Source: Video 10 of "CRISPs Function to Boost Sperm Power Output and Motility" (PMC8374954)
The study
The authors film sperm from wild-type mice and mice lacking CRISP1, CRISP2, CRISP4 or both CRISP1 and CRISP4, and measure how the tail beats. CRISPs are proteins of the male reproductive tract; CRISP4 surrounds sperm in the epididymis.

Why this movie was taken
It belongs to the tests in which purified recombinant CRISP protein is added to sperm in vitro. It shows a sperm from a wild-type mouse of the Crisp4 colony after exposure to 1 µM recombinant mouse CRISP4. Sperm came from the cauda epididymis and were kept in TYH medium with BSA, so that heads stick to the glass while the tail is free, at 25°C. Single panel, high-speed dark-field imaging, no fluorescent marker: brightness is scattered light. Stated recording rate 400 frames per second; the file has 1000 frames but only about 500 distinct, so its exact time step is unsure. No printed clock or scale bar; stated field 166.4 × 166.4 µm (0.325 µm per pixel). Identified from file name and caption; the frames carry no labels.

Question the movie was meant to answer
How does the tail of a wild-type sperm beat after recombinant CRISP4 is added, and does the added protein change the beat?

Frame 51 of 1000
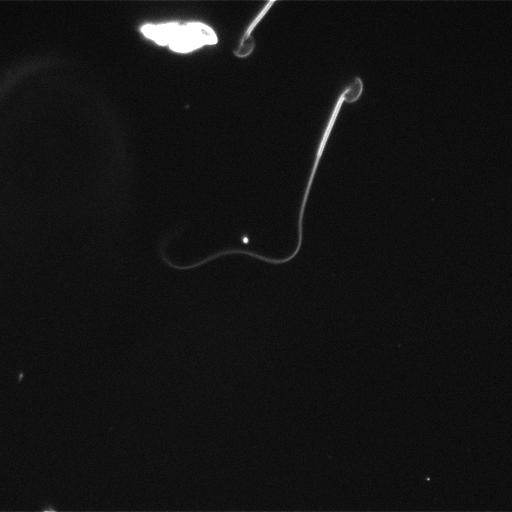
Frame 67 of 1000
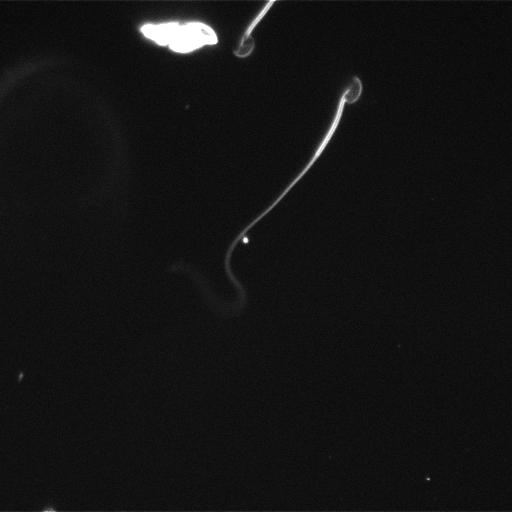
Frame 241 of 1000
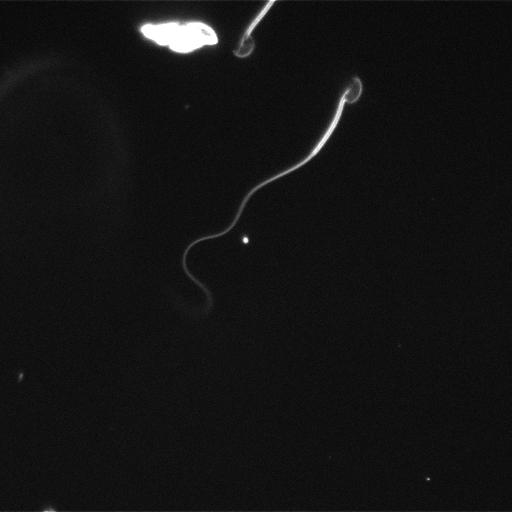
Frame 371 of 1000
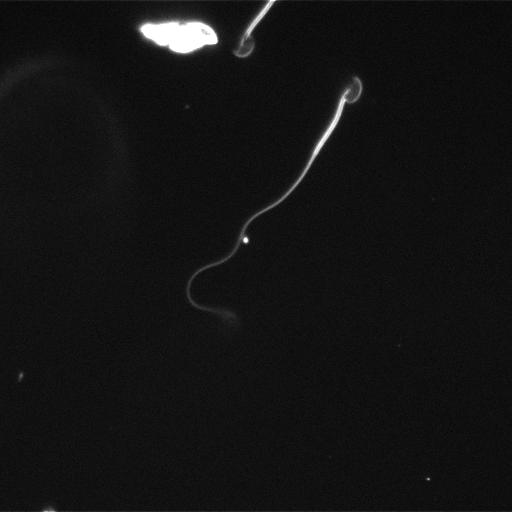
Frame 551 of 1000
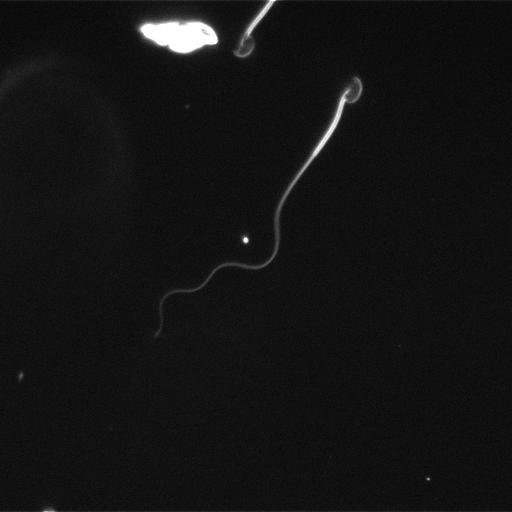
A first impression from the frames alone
Two rhythms in one flagellum: the distal tail bends about three times per base swing without locking to it. Bends of one sense arise about every 18-21 file frames (up to 30 late), while the midpiece reverses about every 68. Short-wavelength bends ride the principal piece whether the midpiece is forward (frames 241, 571, 742), nearly straight (428, 551, 799) or reversed (457, 599, 913). A flagellum usually passes one base-generated wave tipward at a single frequency. This tail may hold a second autonomous oscillator in the thinner principal piece, or the stiff midpiece may filter out a fast component and pass only a slow one. The earlier notes say another treated sperm (Crisp1 wild type plus CRISP1) has a quick distal train, but an untreated Crisp4 wild-type cell and a Crisp4-null cell given CRISP4 do not. A treatment link is therefore only a hypothesis from single cells.

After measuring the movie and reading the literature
Sperm tail beats faster than its base
In 3 of 8 filmed mouse sperm held by the head, the base of the tail sways slowly while the rest carries about three times as many waves; in the one cell tested well the two drift out of step, and one of the three had no added CRISP protein.

What could not be tested comes first: no movie frees the head, stops the midpiece or shows depth, and there is one cell per condition. Cause and mechanism are inference. Supplementary Figure 6, the paper's frequency plot after CRISP, was not viewed.

A sperm tail is normally described by one beat running from base to tip. This cell differs. Its centreline, traced in all 500 distinct frames, shows a neck and midpiece swinging at 15.5 cycles per 1000 file frames and a principal piece carrying waves at about 50.8. The first reader's counts hold: distal bends every 19.8 ± 2.9 frames, base swings about every 67.

In this cell the fast waves drift against the slow ones: 46.1 cycles to 13.6, with five slips relative to 3:1. Against that, plain bend counting gives 47 to 16, or 2.94, the locking index by itself is weak because few cycles were filmed, and a loose lock near 3.5:1 is not excluded. The frequency does not step at one place. The slow wave travels on towards the tip, and the fast one rises from 20-25 µm, near the end of the midpiece (about 24 µm), and dominates beyond 40 µm.

Of 8 cells measured, 3 have about three distal bends per base bend: this one, Video 9 (41 to 14) and the untreated Video 2 (21-24 to 8). The other 5 are one to one at mid-tail, so the method finds the ordinary beat; Video 1 has a few extra bends nearer the tip. Drift is shown in only 1 of 8. Video 9 looks partly coupled, and locking in Video 2 is untested. CRISP is not required (Video 2) nor sufficient (Videos 11, 12), but 2 of 2 treated wild-type cells against 1 of 3 untreated ones leaves an influence open.

The best reading, inferred, is a fast rhythm generated where the stiff midpiece gives way to the thinner principal piece. A weak fast drive from the base, filtered by stiffness, is not excluded (coherence 0.20 at 4 µm), nor is an effect of tethering.

The paper prints one frequency for this cell, 7.3 Hz, and Figures 1 and 6 plot none by position. In a POD like the paper's, the slow rhythm fills the first two modes and the fast one the third. Absolute rates are uncertain. The nearest paper opened, on tethered human sperm, reports a second harmonic; a drifting ratio near three is what remains new, within a limited search.

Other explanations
1. Exact third harmonic of one beat: in this cell contradicted by 5.3 slips, although wide-filter counting gives 2.94. For comparison Video 3 shows a true harmonic at 27.0 and 54.0. About 5% here; open for Videos 2 and 9.
2. Base-generated fast drive filtered by the stiff midpiece: not excluded. Fast RMS at 4 µm is 0.0042 against 0.035 slow, coherence with 60 µm 0.20; low coherence may partly be tracing noise. About 20%.
3. Slow base rhythm is passive or switch-like rocking driven by the tail on its tether: a linear passive base would follow the 50-cycle force and the slow wave is led by the base, but a nonlinear version is open. About 12%.
4. Tracing, projection or duplicated-frame artefact: about 3%. Bends are visible by eye, kept frames are distinct, and the same tracer gives one rhythm in five cells.
5. Effect of recombinant CRISP: about 5% as the needed cause (Video 2 untreated has it; treated Videos 11 and 12 lack it).

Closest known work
Nearest opened: PMC5680276 (Saggiorato 2017, passages read). Tethered human sperm with a fundamental and its second harmonic. Same: two spectral components in one tail. New here: a non-integer ratio near 3 with drift, and a base/tail split of which component dominates.
- PMC8159377 (Nandagiri 2021, passages read): same tethered mouse assay; about 7 Hz mean cycle, large cycle-time variability, four POD modes; no two frequencies in passages read.
- PMC7353979 (bovine waveforms, passages): beats reduced to one period.
- PMC8048621 (passages): long sperm can hold several active bend regions; cites Woolley 2007 on quail sperm, which I could not find or read.
- PMC10063217 (tapered-stiffness curvature model, passages): limit-cycle beats; wavenumber depends on stiffness taper.
- Double waves in insect sperm are known to me from memory only (a check found none), so a known kind in other animals is possible.

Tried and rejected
- Exact 3:1 harmonic in this cell: rejected by slips, with the caveat that bend counts give 2.94.
- Modulation of fast frequency by base phase: 0.214 against surrogate 95% 0.215; not claimed.
- Fully independent rhythms in Video 9: not supported; several locking indices exceed surrogates, and at mid-tail its single largest peak is still the slow one, 13.9.
- Conversion to Hz from printed POFs: rejected, inconsistent frame rates.
- CRISP requirement: rejected by untreated Video 2.
- First traces of Video 12 and Video 2 failed in part and were redone; Video 2 numbers of a check are not used. Its final trace has no short frames, but a static band near the neck makes its base count (8) less sure.
- Literature searches found no match; PMC titles and abstracts only.

